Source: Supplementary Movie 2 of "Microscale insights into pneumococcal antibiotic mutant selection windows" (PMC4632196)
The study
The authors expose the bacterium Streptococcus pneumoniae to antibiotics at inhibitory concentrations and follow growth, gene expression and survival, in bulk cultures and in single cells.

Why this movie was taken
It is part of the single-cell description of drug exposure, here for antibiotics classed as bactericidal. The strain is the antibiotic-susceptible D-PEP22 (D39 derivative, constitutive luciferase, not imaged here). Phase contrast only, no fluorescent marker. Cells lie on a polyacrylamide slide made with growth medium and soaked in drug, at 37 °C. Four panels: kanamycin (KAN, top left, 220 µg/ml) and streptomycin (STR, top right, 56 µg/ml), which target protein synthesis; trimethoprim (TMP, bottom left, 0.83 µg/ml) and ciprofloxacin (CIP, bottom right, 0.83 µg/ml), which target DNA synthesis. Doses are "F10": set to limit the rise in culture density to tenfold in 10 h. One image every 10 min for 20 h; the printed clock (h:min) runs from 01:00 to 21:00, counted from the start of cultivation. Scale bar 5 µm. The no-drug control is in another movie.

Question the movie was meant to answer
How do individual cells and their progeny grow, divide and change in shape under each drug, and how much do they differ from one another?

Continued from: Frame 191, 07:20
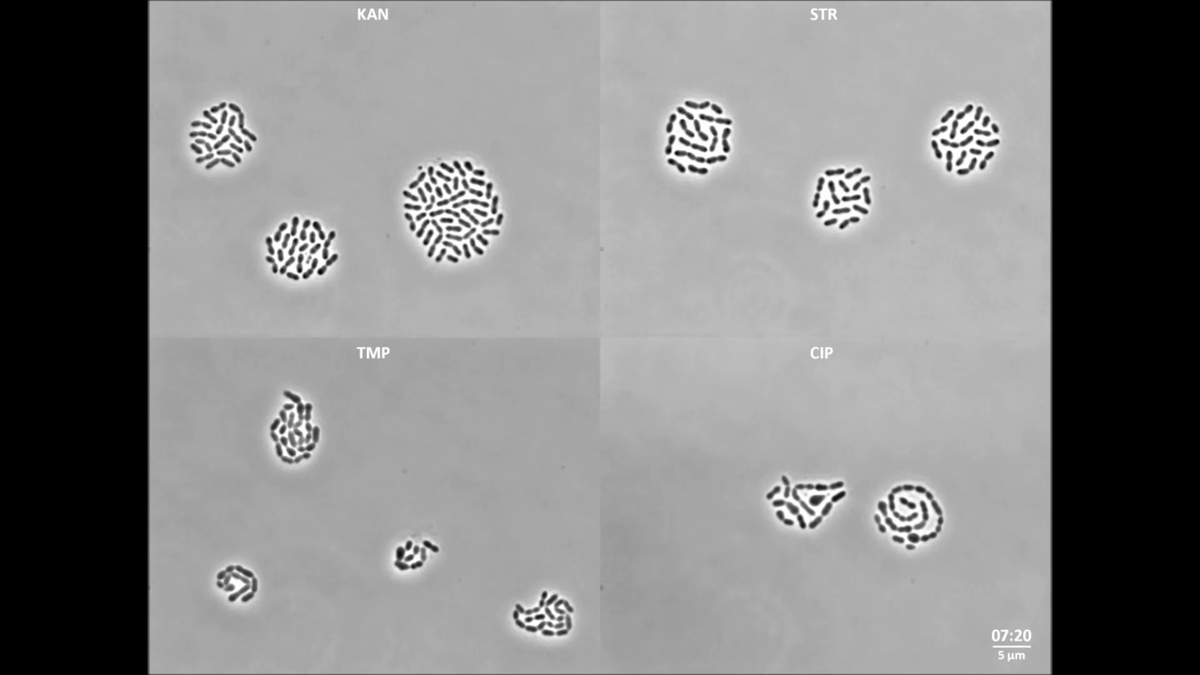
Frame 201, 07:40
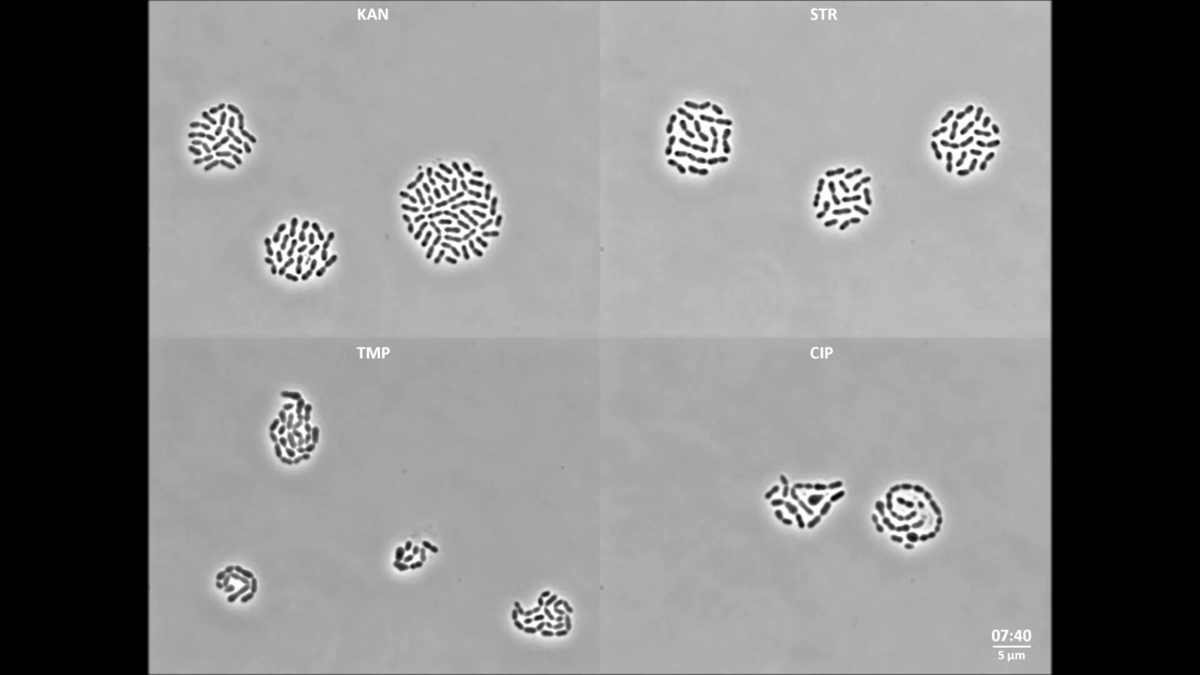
Lysis now removes part of the ciprofloxacin spiral. Within the first ten minutes, about two adjoining cell bodies on its inner coil lose their dense cytoplasm and become pale, ragged remnants, and by 07:40 these have faded further, leaving a gap in the chain with a small, dark, rounded body at its upper end. So rapid a loss indicates envelope rupture rather than a focus change. The pale cell noted earlier lies just beyond the gap and stays whole, so the cells that burst were dark, normal-looking neighbours: paleness did not predict which would fail. Adjoining cells may have failed together because, as sisters, they shared chromosome damage or an unfinished septum; autolysin could have completed the rupture. The outer coil stays dark, as do the swollen and stout cells, so division failure does not predict which cell lyses first.

The trimethoprim tip cell swings further on its polar hinge, probably through septal splitting or slight growth. Kanamycin and streptomycin patches barely change.

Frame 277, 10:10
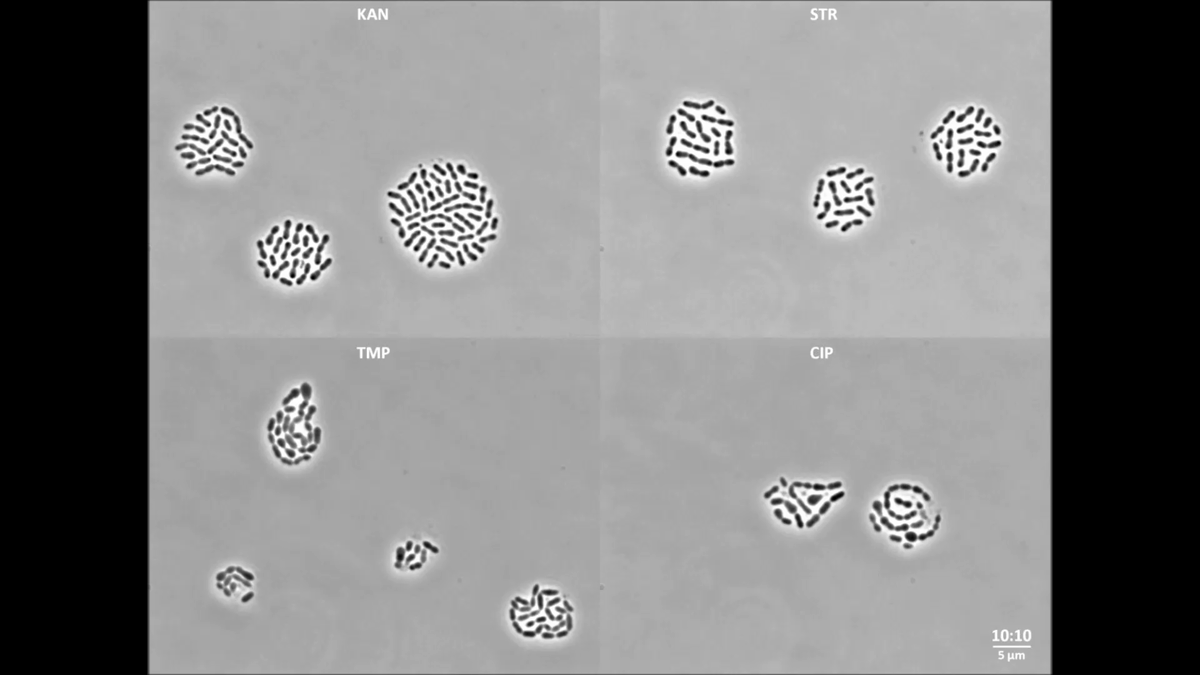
Lysis now reaches streptomycin and both DNA-targeting treatments. In the rightmost streptomycin patch, two or three joined cell bodies turn pale at about 08:40 and leave only specks by 09:00. In the smallest trimethoprim group, an outer cell of the ring disappears by 08:30 and cells on its open side by 10:00, when a stout end cell of the middle group also collapses. In the uppermost group, the protruding arm folds alongside its neighbours, and the cell at the bend swells to about 2.2 by 1.4 µm. Thymidylate shortage probably lets mass and wall synthesis outrun chromosome replication and division, although a local wall defect could also make this bulge. The far-edge group instead grows by about a quarter.

Under ciprofloxacin, the spiral's outer coil loses cells between 08:20 and 08:50, leaving a gap and faint remnants. The neighbouring, arrested group loses one cell of an outer pair at 08:20 while its sister stays dark. The swollen and stout cells remain phase-dense.

Kanamycin patches still expand by roughly a tenth, mainly because cells broaden: few new bodies appear and several become club-shaped, with one wide pole. Residual synthesis thus continues with little division. Streptomycin patches barely enlarge.

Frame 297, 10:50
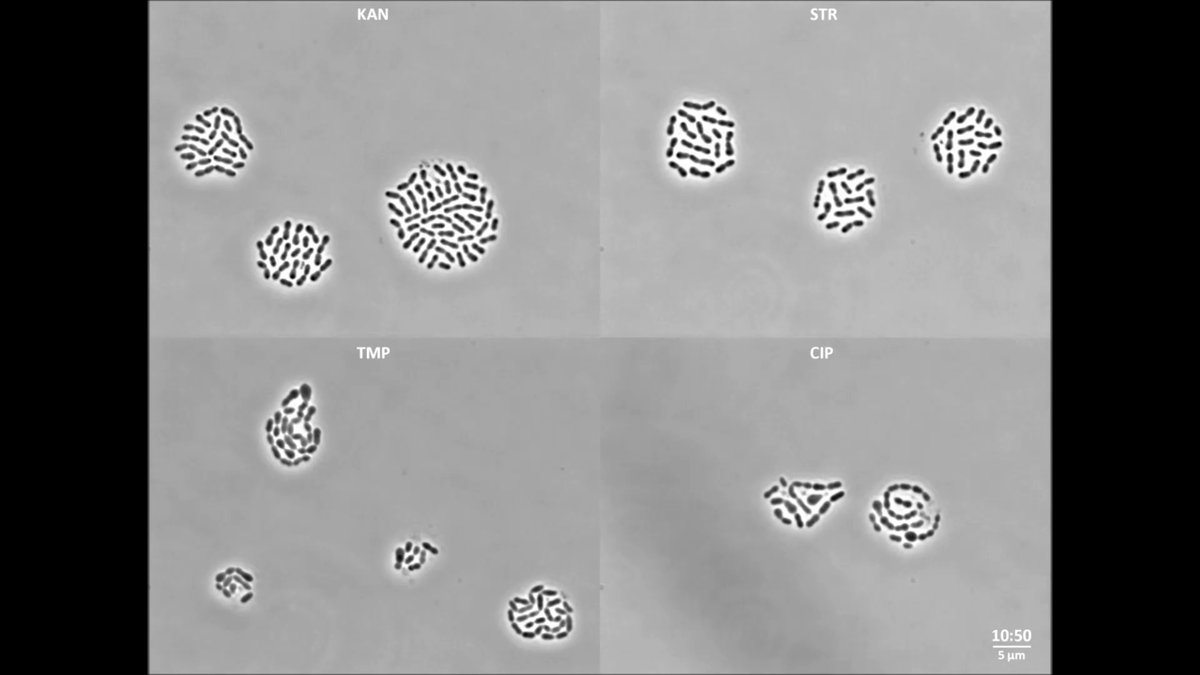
Lysis now removes one or two more kanamycin-treated cells while the rest of their patch stays intact. At the upper edge of the largest patch, next to the remnants seen since about five hours, dark cell bodies give way to small pale fragments and leave a notch. The neighbouring cells remain dense, so envelope failure is still local. The repeated losses at this site could reflect damage shared by sister cells or autolysin released by the first to rupture; phase contrast cannot separate these.

In the far-edge trimethoprim group, the protruding arm folds down over the open side and rounds off the colony, probably by pivoting at a partly split septum as slow elongation continues beneath it. The swollen cell in the uppermost group neither divides nor bursts.

Streptomycin patches and both ciprofloxacin groups barely change. The spiral's gap does not clearly widen, and the stout and swollen cells stay dense, so lysis there comes in bursts separated by quiet periods.

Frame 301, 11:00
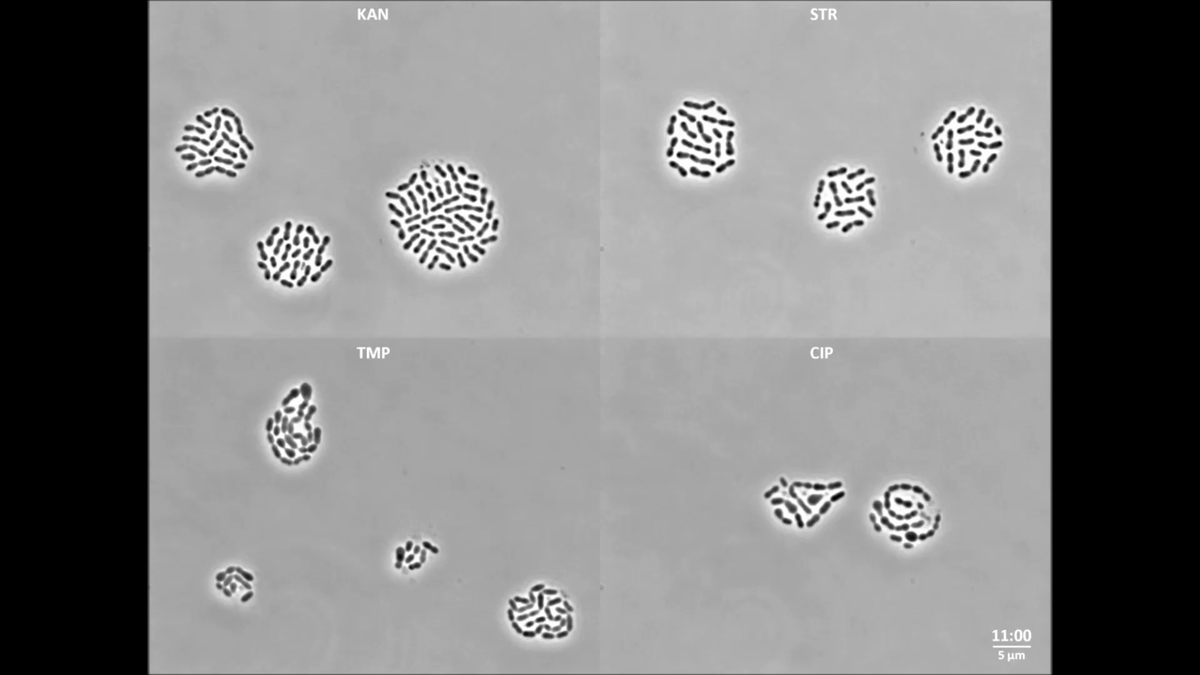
The cells neither grow, divide nor lyse visibly in these ten minutes, so any growth left under these doses is too slow to see at this interval. Under ciprofloxacin, where lysis has been most disruptive, every dark cell in both groups keeps its place and outline. The spiral's gap and its pale remnants are unchanged, and the panel's shift in brightness comes from illumination rather than from the cells. The cells beside the gap have stayed dense, so rupture is not steadily spreading along the chain.

The swollen, tapered cell and the stout cell still hold their cytoplasm without constricting. Their envelopes therefore remain intact despite prolonged division failure, though whether they could recover is unknown. Kanamycin and streptomycin patches keep their arrangement, and the notch in the largest kanamycin patch does not widen. The trimethoprim groups also hold their shape, including the uppermost group's swollen cell.

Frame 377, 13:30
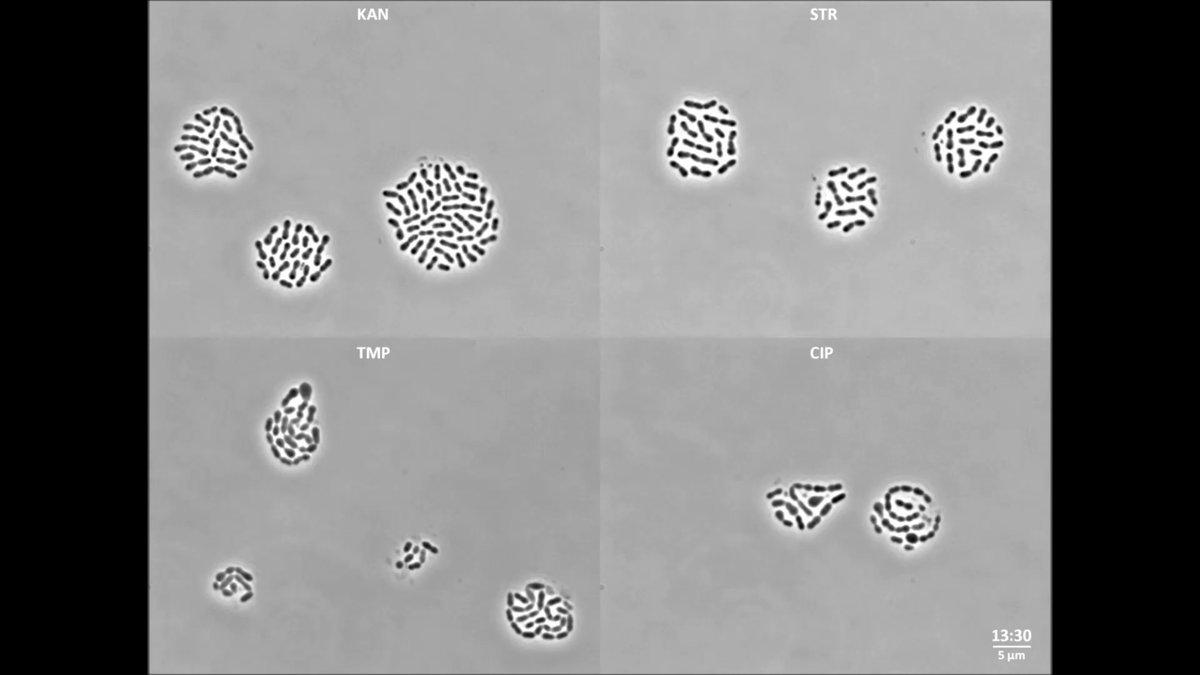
Lysis continues in three treatments while kanamycin patches change little. At the left edge of the middle streptomycin patch, the upper half of a four-body chain gives way to small fragments at about 12:30, while its lower bodies stay dark and the rest of the patch barely grows. Long growth arrest therefore does not protect every cell, and sisters in one chain need not fail together.

Under trimethoprim, the far-edge group, until recently still growing, loses cell material from its upper rim within the first 40 minutes, and the uppermost group loses an inner cell at about 12:30. The middle group holds until about 13:00, when its remaining stout end cell breaks down, leaving debris beside a small, dark round body. Continued growth without enough thymidylate may expose cells to lethal imbalance ("thymineless death" in other bacteria), but the stalled group's loss shows that active growth is not required. The uppermost group's much larger swollen cell stays intact, so enlargement alone does not decide which cell bursts.

Under ciprofloxacin, the cell at the outer corner of the arrested group, sister of the one lost earlier, is gone by 12:00, while the swollen and stout cells persist.

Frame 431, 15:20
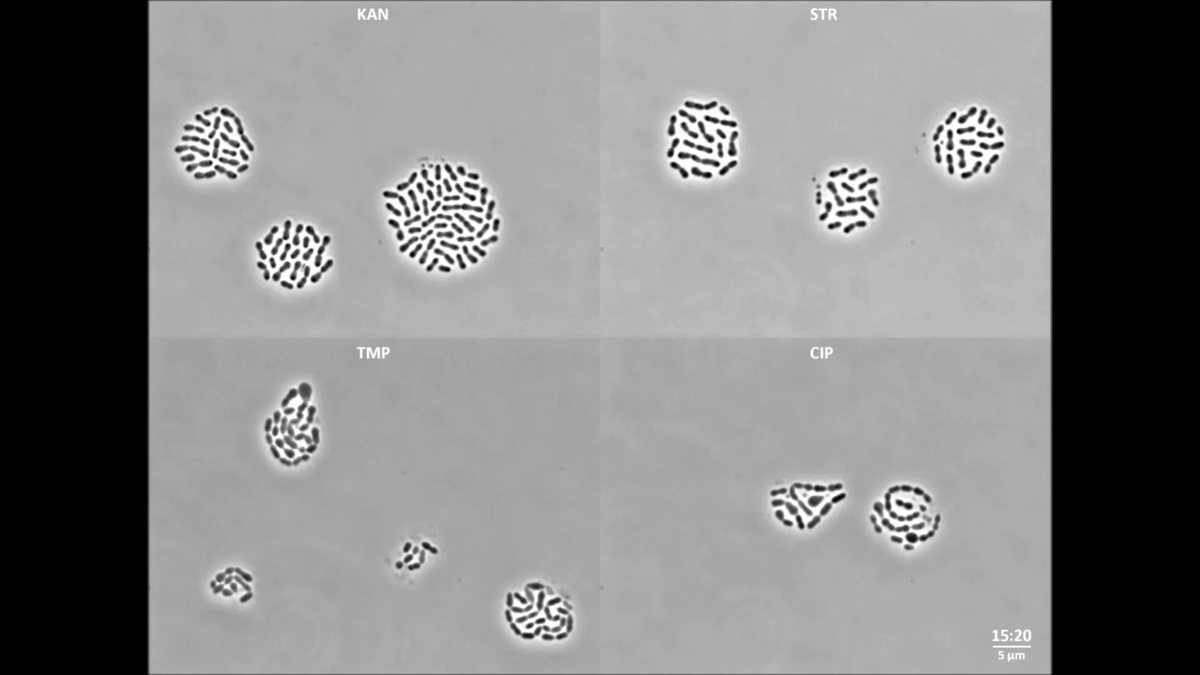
Most cells are now arrested but intact: over nearly two hours no clear new lysis appears under any drug, so earlier losses give way to a quiet spell rather than a steady decline. The debris beside the kanamycin and streptomycin patches has not grown, and their cells stay dense. Many are no longer evenly constricted, however, but club-shaped, with one pole wider than the other, most obviously under kanamycin. Inhibited translation may hold overall growth low while leaving wall growth unbalanced between daughters.

A few survivors still move or grow slightly. In the trimethoprim ring that lost cells before ten hours, one inner cell lengthens and pushes its darker end out at the group's edge, and inner cells of the far-edge group seem a little longer. Residual elongation or late septal splitting could explain both. In the arrested ciprofloxacin group, the outer pair near the faded cell tucks closer to its neighbours by about 14:00, probably by pivoting into the space left.

The largest swollen cells under trimethoprim and ciprofloxacin neither divide nor burst, unlike the stout trimethoprim cells that have already broken down. Unruptured envelopes still cannot show whether they could recover.

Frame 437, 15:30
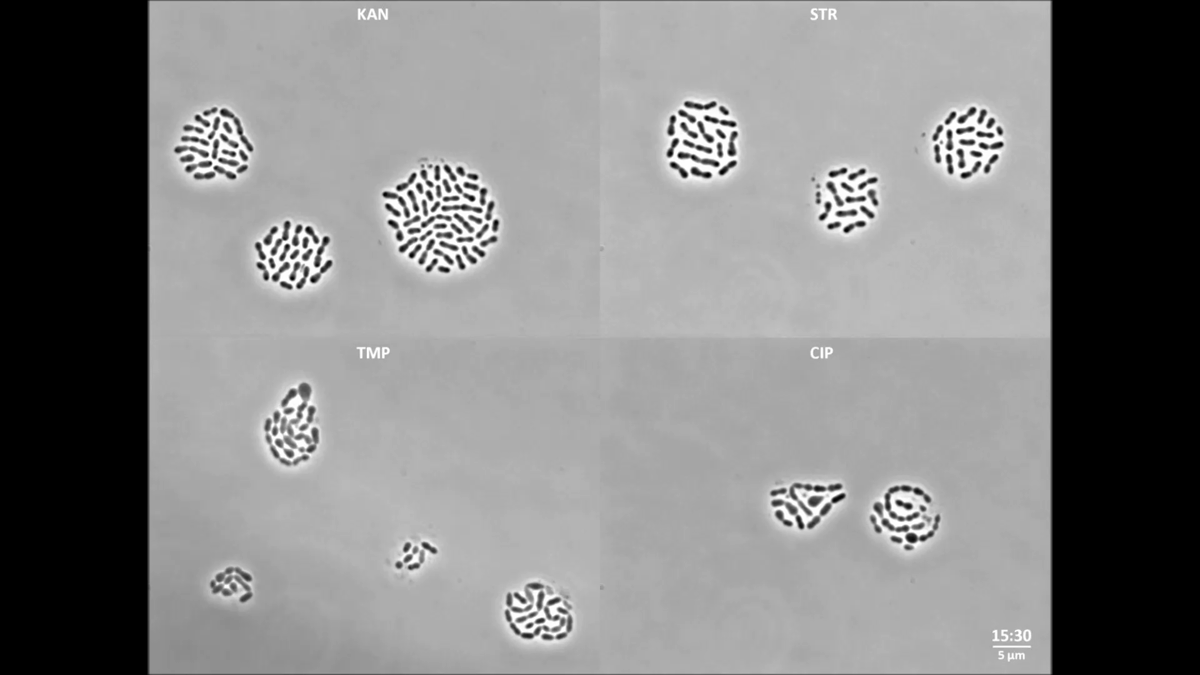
The cells show no visible growth, division or lysis under any drug in these ten minutes, so the arrest continues without collapse. Under trimethoprim, the swollen cell of the uppermost group keeps its size and smooth outline, with no constriction. Its wall is therefore still holding, and any remaining expansion is too slow to see at this interval. The small round body and the dense cells beside the debris in the middle group also persist, as does the packed remnant of the former ring; the panel's uneven brightness is illumination, not loss of cytoplasm.

Kanamycin and streptomycin patches keep their cell arrangements, and the ciprofloxacin groups retain both their gaps and their dense, undivided swollen and stout cells. Wall synthesis and hydrolysis are probably both low in most survivors, but intact envelopes cannot distinguish reversible arrest from death without lysis.

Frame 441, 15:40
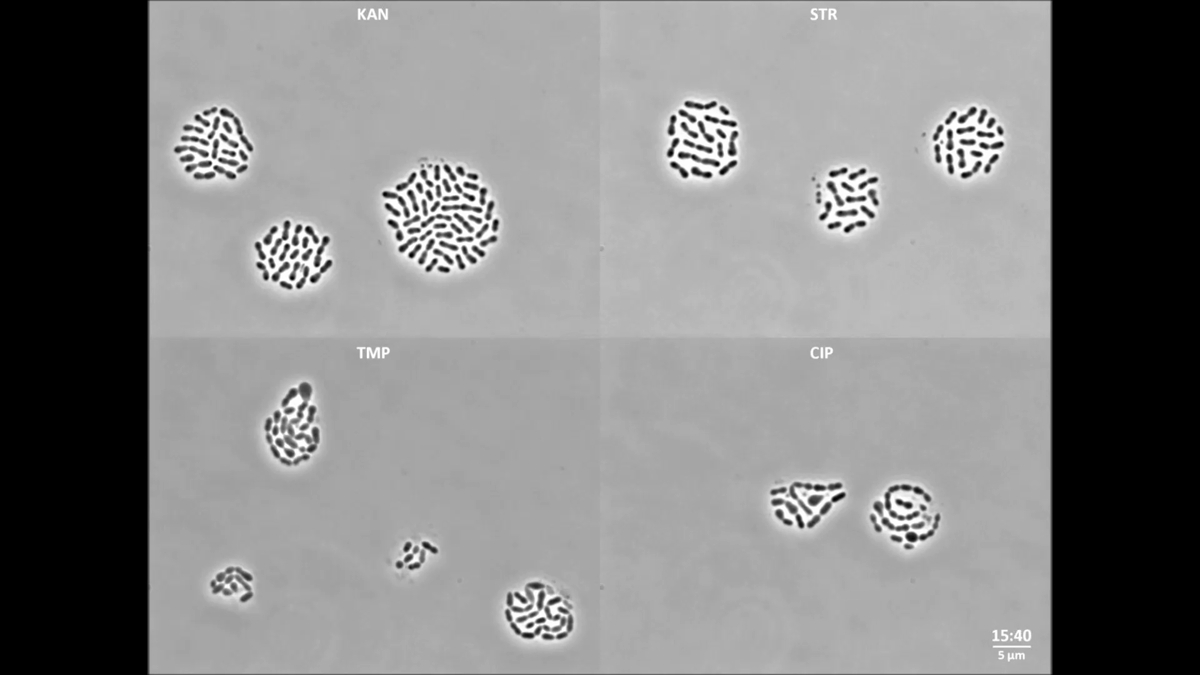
The cells remain arrested under all four drugs, with no visible growth, division or lysis in these ten minutes. With the trimethoprim panel now evenly lit, every dark cell seen at 15:30 is still present in the same arrangement, including the small round body and its neighbours in the middle group, so the earlier unevenness hid no loss of cytoplasm.

The swollen trimethoprim cell keeps its smooth, unconstricted outline, but it is a flatter grey than the stout ciprofloxacin cell. It is now about 1.7 µm wide, a fifth wider than at ten hours, and paler than it was then. Its cytoplasm may therefore be more dilute, as if volume had outpaced synthesis of new material, although phase contrast also renders broad objects unevenly. What the frames support is an unruptured envelope.

Kanamycin and streptomycin patches and both ciprofloxacin groups keep their cells and gaps, so earlier ruptures are still not spreading to adjoining cells.

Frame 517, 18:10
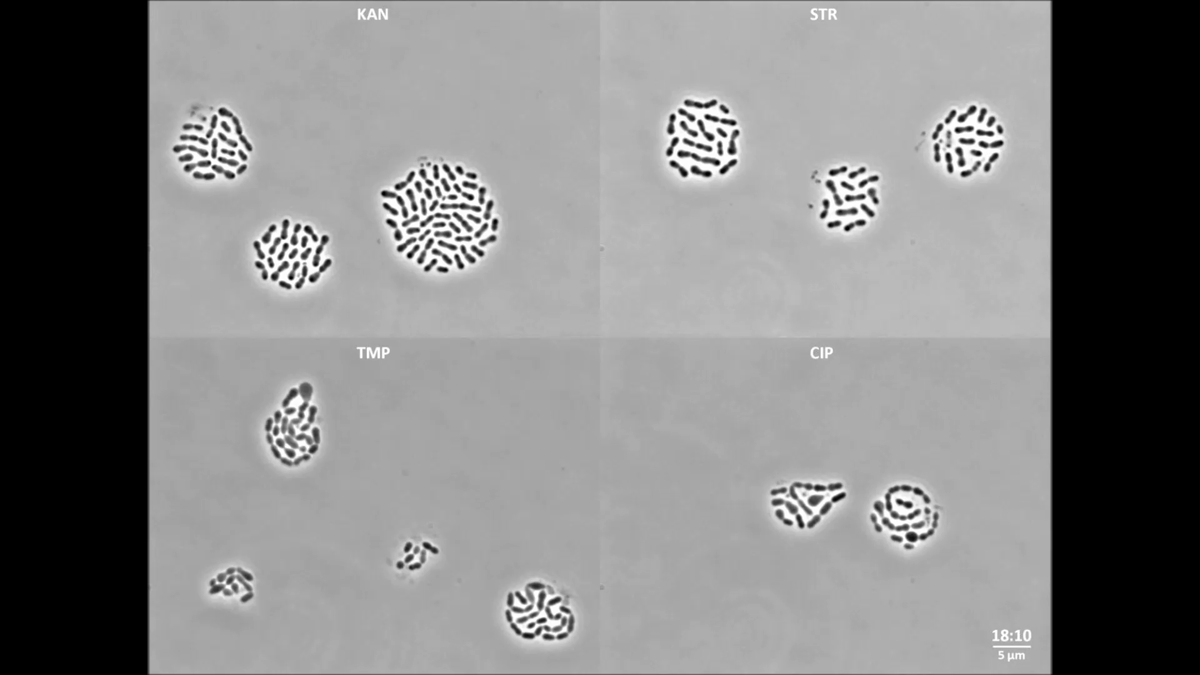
Lysis resumes after the quiet spell, mostly in aminoglycoside-treated patches. Under kanamycin, the leftmost patch, whole until now, loses a few neighbouring cells at its upper edge: pale material appears there by about 16:50, and a notch with scattered fragments remains at 18:10. Under streptomycin, an upright constricted pair near the left side of the rightmost patch fades from about 17:20, and the last two bodies of the half-lysed chain beside the middle patch break up between 16:00 and 17:00, about four hours after their sisters. Neighbouring cells stay dense, so rupture remains local despite prolonged growth arrest. Slow envelope damage or chance autolysin activation could explain such late, scattered deaths.

Under ciprofloxacin, the spiral shifts by about 16:00: its outer arc closes round and debris moves outward, then the layout barely changes. Released bending strain or slight elongation could drive this; no clear division accompanies it. The swollen and stout ciprofloxacin cells and the swollen trimethoprim cell remain unruptured.

In the smallest trimethoprim group, the cell that had pushed out at the edge enlarges into a stout, dark body, so some residual growth continues without division. The far-edge group loses a pale rim cell at about 16:30.

